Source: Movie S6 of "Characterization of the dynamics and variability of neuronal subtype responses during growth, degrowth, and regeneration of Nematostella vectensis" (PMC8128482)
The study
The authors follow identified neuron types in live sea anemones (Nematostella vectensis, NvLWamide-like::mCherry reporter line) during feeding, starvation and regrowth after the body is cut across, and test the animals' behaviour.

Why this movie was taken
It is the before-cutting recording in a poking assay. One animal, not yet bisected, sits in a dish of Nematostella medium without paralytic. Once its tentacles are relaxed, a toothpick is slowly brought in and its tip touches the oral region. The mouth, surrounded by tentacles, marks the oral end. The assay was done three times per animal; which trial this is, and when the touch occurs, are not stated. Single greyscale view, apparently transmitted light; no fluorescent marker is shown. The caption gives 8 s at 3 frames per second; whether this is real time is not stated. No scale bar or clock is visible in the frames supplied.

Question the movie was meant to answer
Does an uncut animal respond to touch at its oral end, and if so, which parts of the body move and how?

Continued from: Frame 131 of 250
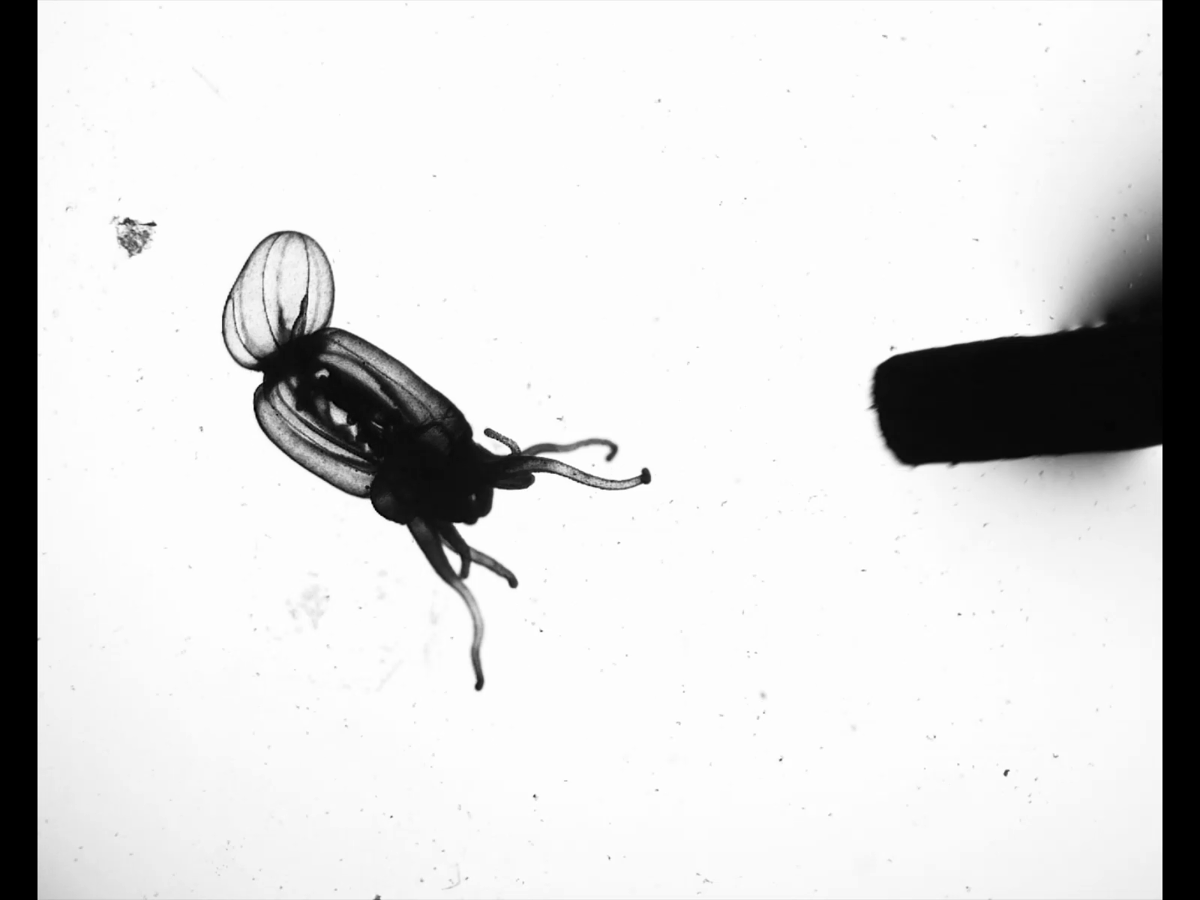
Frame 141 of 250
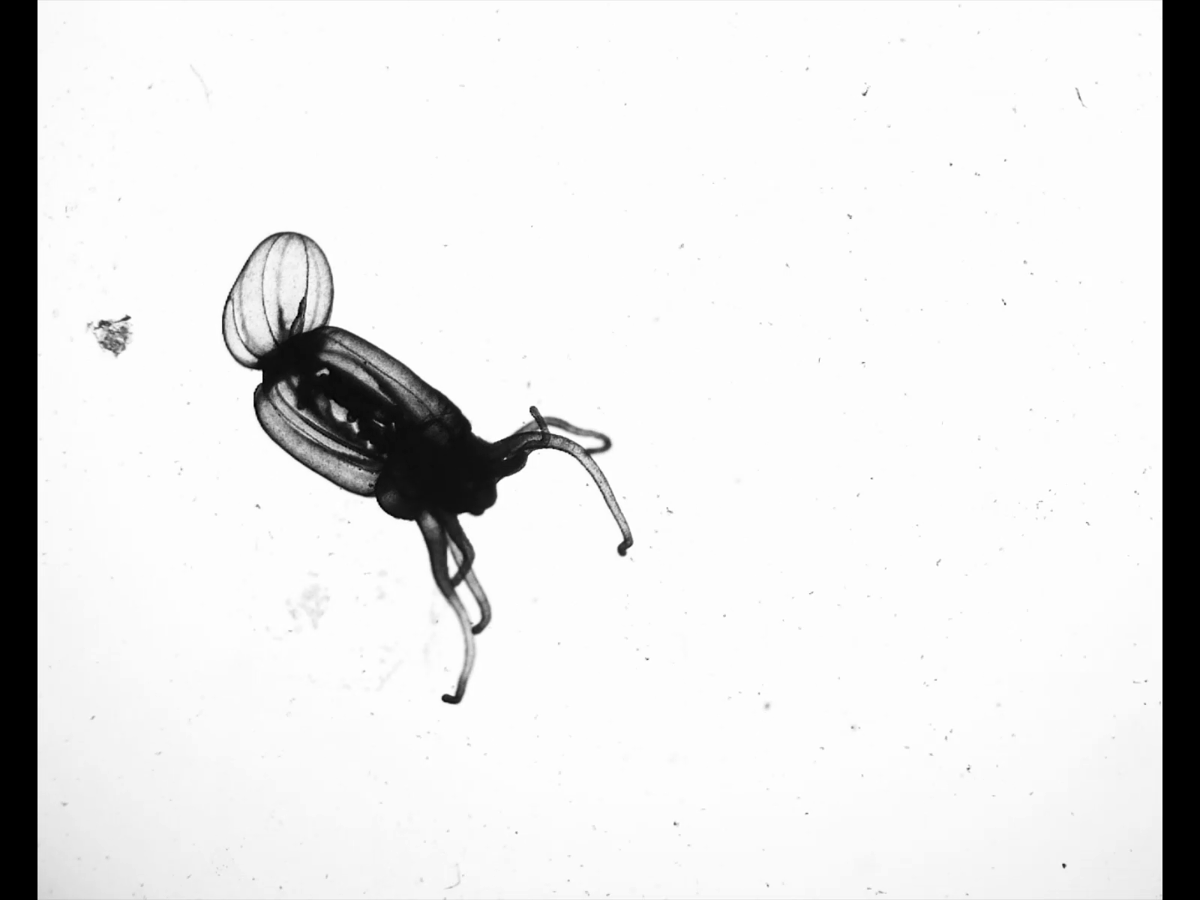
The polyp keeps its contracted column with the toothpick now out of view, while its tentacles begin to recover. The column is no longer than before and the tissue around the mouth stays dark and compact. Passive elastic tissue released from a push would probably have begun to rebound, so this strengthens the case for sustained longitudinal muscle tone, although the interval is short.

The tentacles behave differently. The long ones are still far shorter than before the touch, but the longest gains about a fifth in length, probably as its muscle starts to relax and fluid re-enters. The long tentacles on both sides of the mouth curve away from the tool's exit path and hook at their tips, reversing much of the earlier swing, and one shorter tentacle exposes more length, which could also be a turn into view. A suspended clump beside the animal has drifted far, so residual water movement may bend them; one short tentacle swings the opposite way, leaving room for local muscle activity or an eddy.

The waist hardly moves and the aboral bulb keeps its enlarged, rounded shape, so the fluid displaced at contact has not visibly returned to the oral column.

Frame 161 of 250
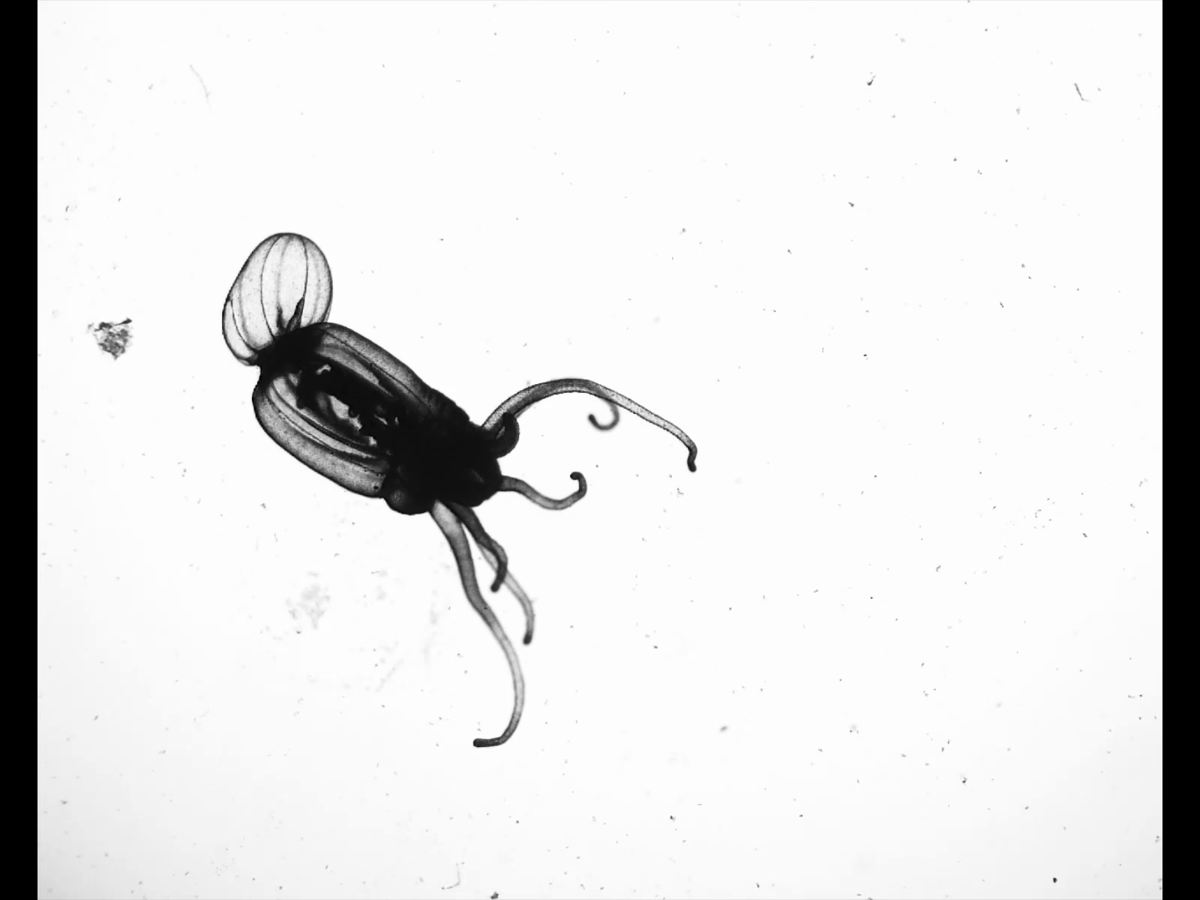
The tentacles are recovering before the column does. The long tentacles on both sides of the mouth re-extend steadily: each exposes clearly more length and stays slender and translucent. Their outer-layer longitudinal muscle is probably relaxing while fluid from the gut cavity refills them. Passive stretching by water is less likely, because the clump beside the animal now hardly moves and most particles shift only slightly. Some unbending toward the focal plane may still add to the apparent length.

A shorter tentacle at the mouth uncrosses from its neighbour, swings outward and curls at its tip, while other short ones stay bent close to the crown. Recovery is therefore uneven, consistent with separate control of each tentacle.

The column does not lengthen, and its wall remains dark and folded near the mouth, so mesentery muscle tone probably outlasts tentacle contraction. The waist edges slightly aborally and the bulb stays inflated, which fits slow peristalsis continuing through the response.

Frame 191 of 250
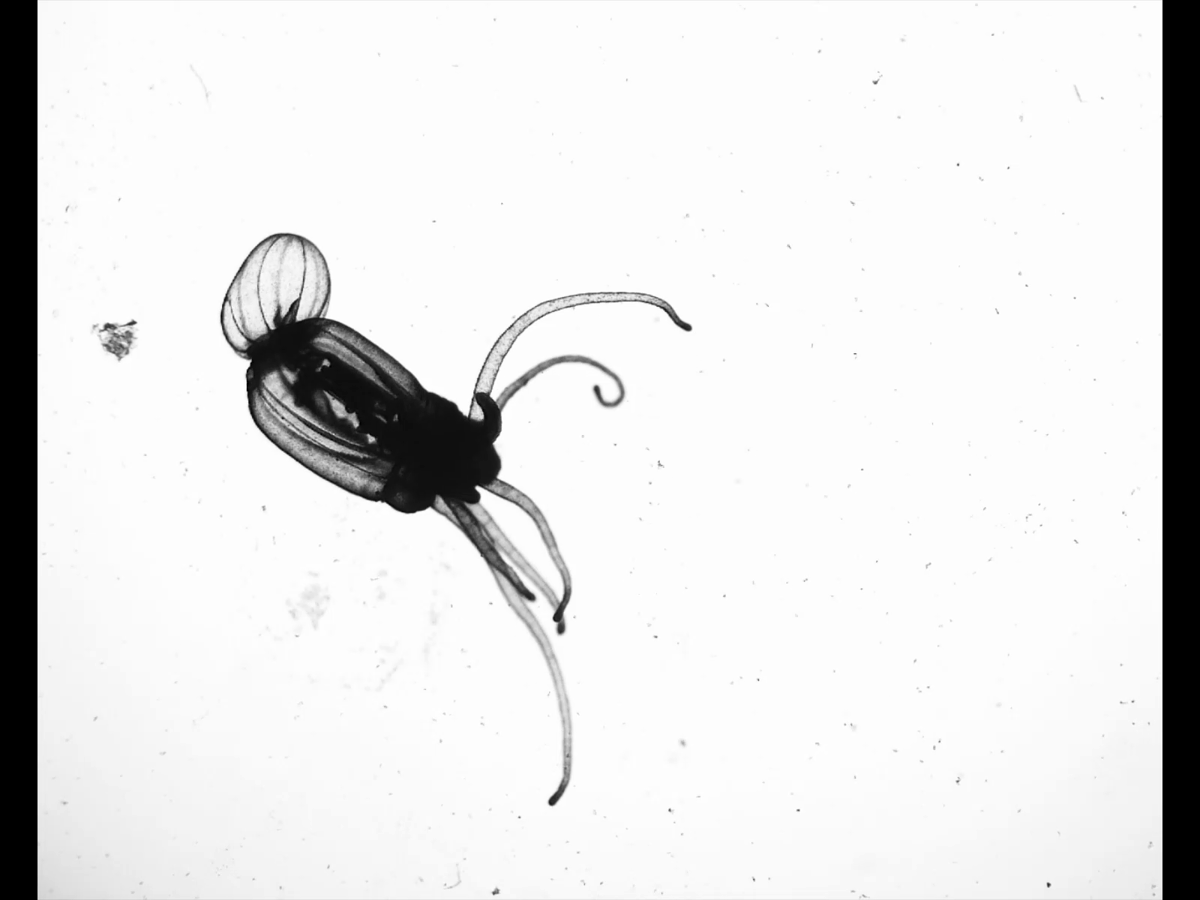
Most longer tentacles keep recovering while the oral column stays contracted. Opposite the separating pair, the longest tentacle extends by about a fifth, mostly early in the interval, and becomes paler. The tentacle that was curled in front of the mouth uncurls, swings to the same side and exposes roughly half as much length again. Lengthening with thinning of the tissue fits longitudinal muscle relaxing as fluid refills the tentacles, though turning into view may add some length. The overlapping pair separates as one swings aborally; its paler base therefore partly reflects lost overlap.

These swings diverge and the suspended clump barely moves, so a single residual current is unlikely; independent one-sided muscle activity, as before the touch, probably resumes. Recovery remains uneven: one stubby tentacle at the mouth stays hooked and dark.

The mouth region remains dark and folded, with no clear re-lengthening of the column, which supports longer-lasting mesentery muscle tone. The waist creeps slightly aborally and the bulb shortens a little, consistent with slow peristalsis.

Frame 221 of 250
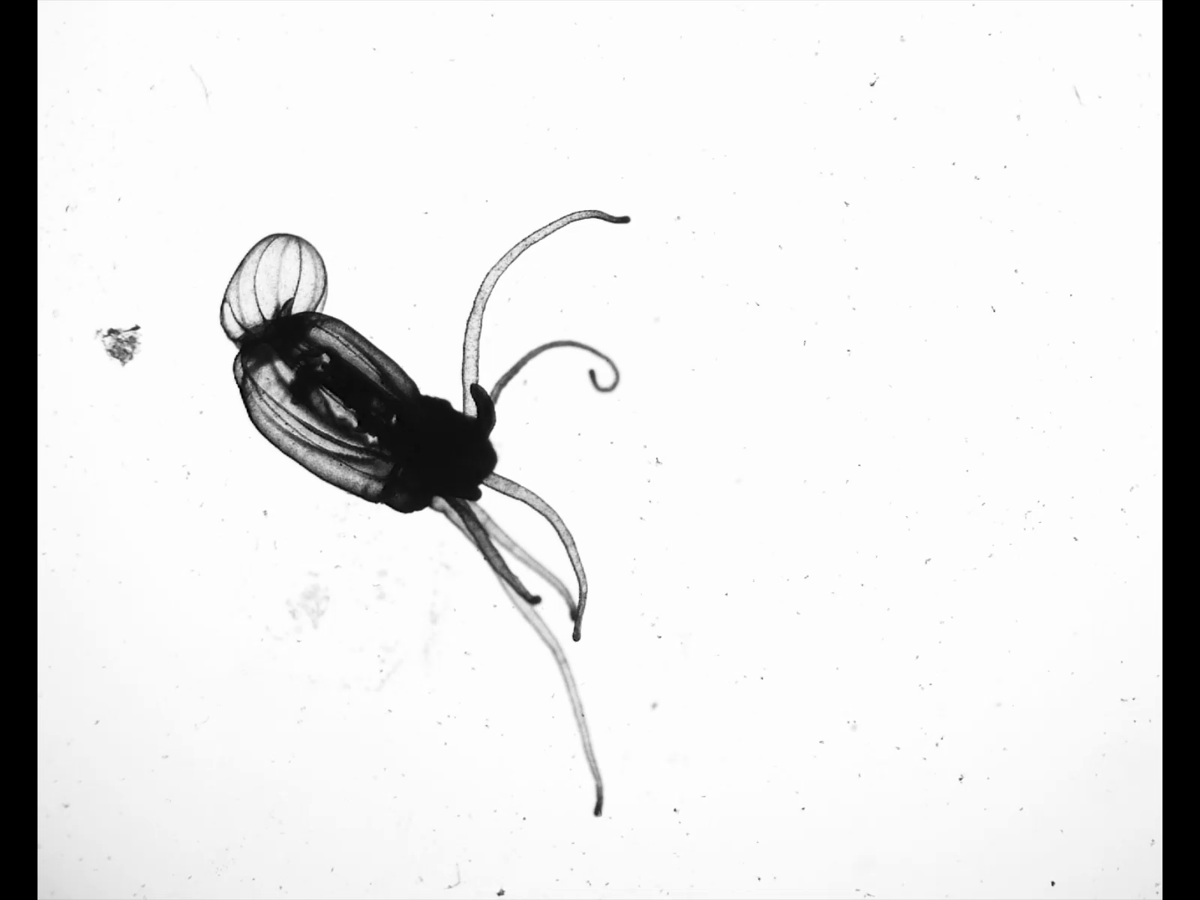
The polyp is back to moving its tentacles individually while the oral column stays contracted. The long tentacle beside the hooked stub swings steadily toward the aboral end with little change in length, and the longest one, across the mouth, swings forward, its hooked tip straightening. They bend in opposite directions relative to the column while the suspended clump barely moves, so one-sided longitudinal muscle shortening fits better than a current. A tentacle nearest the mouth lengthens by about a fifth, probably still relaxing and refilling, but the stub stays short and dark.

The waist now moves clearly and steadily aborally. The column's aboral shoulder fills out as the bulb shortens without widening, strengthening the case for a travelling ring-muscle contraction; some fluid probably slips back through the waist, though bulging in depth cannot be excluded. The column's slight gain in length comes from this aboral end. The mouth region remains dark and folded, so it is not oral recovery, and mesentery muscle tone probably persists there.

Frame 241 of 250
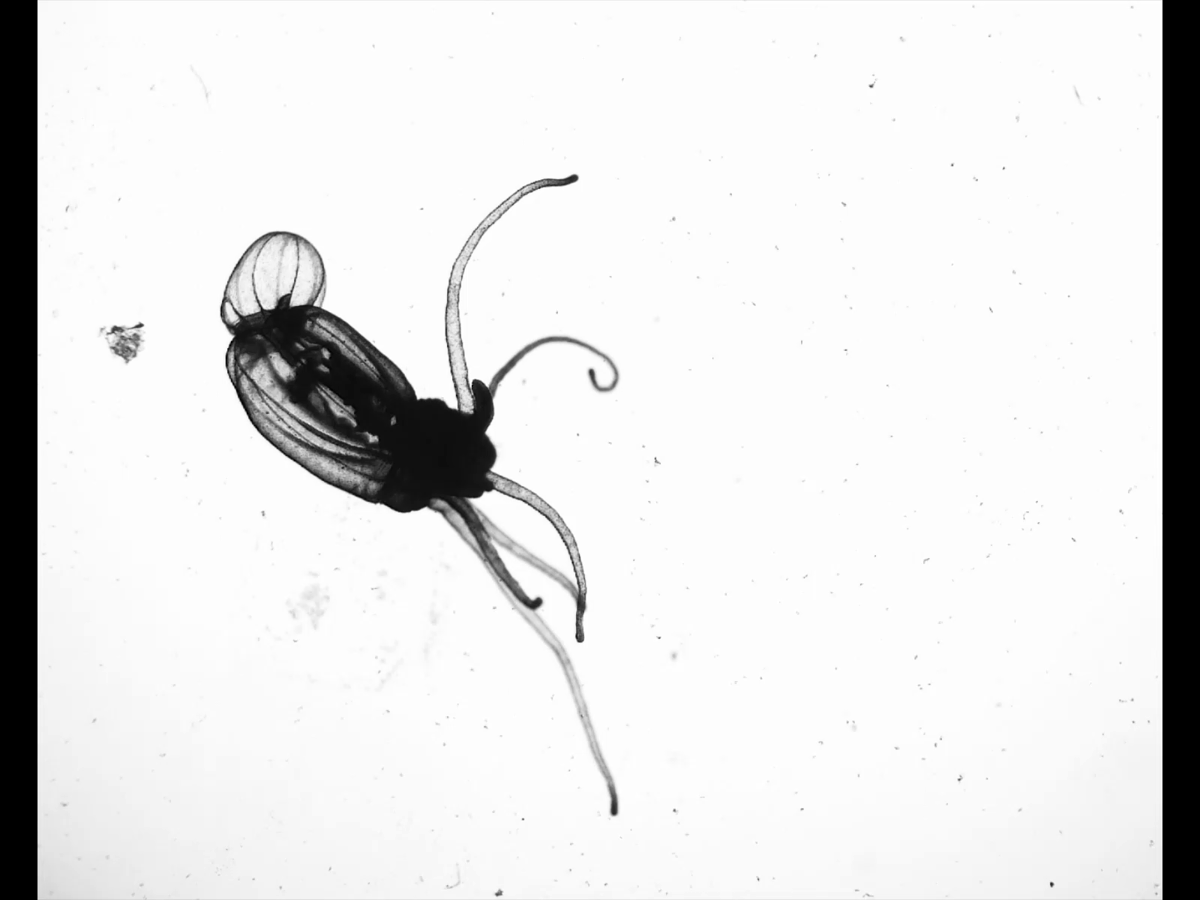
The polyp keeps its oral end contracted while a slow wave, probably of ring-muscle contraction, continues along the aboral column. The waist moves steadily toward the aboral tip, the column's shoulder advances behind it, and the bulb becomes shorter and, if anything, slightly narrower. That strengthens the case for gut fluid passing back through the waist, although its depth cannot be seen. The mouth end hardly shifts, so the column's small gain in length again comes from the aboral side, not from recovery of the touched region.

Most tentacles are nearly still. The long one beside the stub swings aborally by roughly 15 degrees at a steady pace without clear shortening, while the longest one, across the mouth, drifts slightly forward; it has regained about four fifths of its length before touch. Spontaneous one-sided muscle activity remains the likely cause of the swings. The dark stub stays short, and the mouth region stays compact. Within this recording, touch produced fast tentacle retraction with patchy recovery, lasting oral contraction and a sudden filling of the aboral bulb, while the aboral wave, already under way before contact, continued.

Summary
The polyp is a fluid-filled sac moved by ring and longitudinal muscle under a brainless nerve net. The movie holds 25 distinct pictures, each shown for ten frames, which matches 8 s at 3 pictures per second; whether that playback is real time is unknown, so times are given as frames. Before contact (frames 1–101), long, translucent tentacles bent one at a time, a dark cap at the aboral pole relaxed, and a waist crept toward the aboral end, probably as slow peristalsis. Water was stirred by frame 81, the toothpick was in view by frame 91 and overlapped the tentacle crown by frame 111, without visible withdrawal. By frame 121, tentacles on both sides of the mouth had shortened and darkened, the longest by over half. The column had shortened by roughly a tenth, probably by longitudinal muscle contraction in the mesenteries, and the aboral bulb had abruptly become wider, rounder and paler, probably filled by displaced fluid. The column stayed compact after the tool pulled clear by frame 131. The longest tentacle was already lengthening by frame 141 and others followed, probably as muscle relaxed and fluid refilled them; individual bending resumed by about frame 191. At frame 241 the longest tentacle had regained about four fifths of its length and the oral region was still dark and compact, while the waist had moved further aborally and the bulb had become shorter.

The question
Yes, the uncut animal very probably responds to oral touch; the movie answers the question partly. Comparing frames 91–111 with frame 121 shows rapid tentacle shortening, including a tentacle well clear of the tool, so the response spread around the crown. The column also shortened modestly, and the bulb at the far end swelled in the same step. The tool may have pushed the column at first, but its compact posture at frames 131–241, with the tool withdrawn, supports active contraction. The bulb's change looks like passive filling, not contraction of its own wall. The tool hides the exact contact and some tentacles, and stirred water moves others. Two other poking recordings from the study, one before starvation and one after regeneration, likewise show withdrawal only once the tool reaches the oral end. Within this movie there is one animal, one trial and no untouched control, and the whole withdrawal falls between two pictures, so reliability and latency cannot be judged.

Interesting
First, the waist's aboral travel began before touch and continued afterwards at a similar or slightly higher speed per picture. Peristalsis, which normally travels aborally in this species (PMC6825365), may run on circuits partly independent of withdrawal. I am confident of the motion, less of the independence. Tracking waist speed in poked and unpoked animals, with calcium imaging of ring muscle and neurons, would test this.

Second, the bulb swelled with the withdrawal and stayed swollen after the tool left, while several tentacles re-extended and the oral column and one stub stayed contracted at frame 241. The waist may act as a leaky valve: it lets fluid through when the column contracts sharply, then slows its return and so delays reinflation of the oral column; lasting mesentery muscle tone is the alternative. I am confident of the swelling and the unequal recovery, not of the cause. Longer recordings with muscle calcium reporters and tracer beads in the gut could separate these.

Third, the tool's approach and stirred water caused no clear retraction, but touch did. Withdrawal may need a higher mechanical threshold, or adequate force on the mouth. My confidence is low to moderate, because contact onset is hidden. Calibrated water jets and fine-probe touches at tentacles, mouth and column would test it.

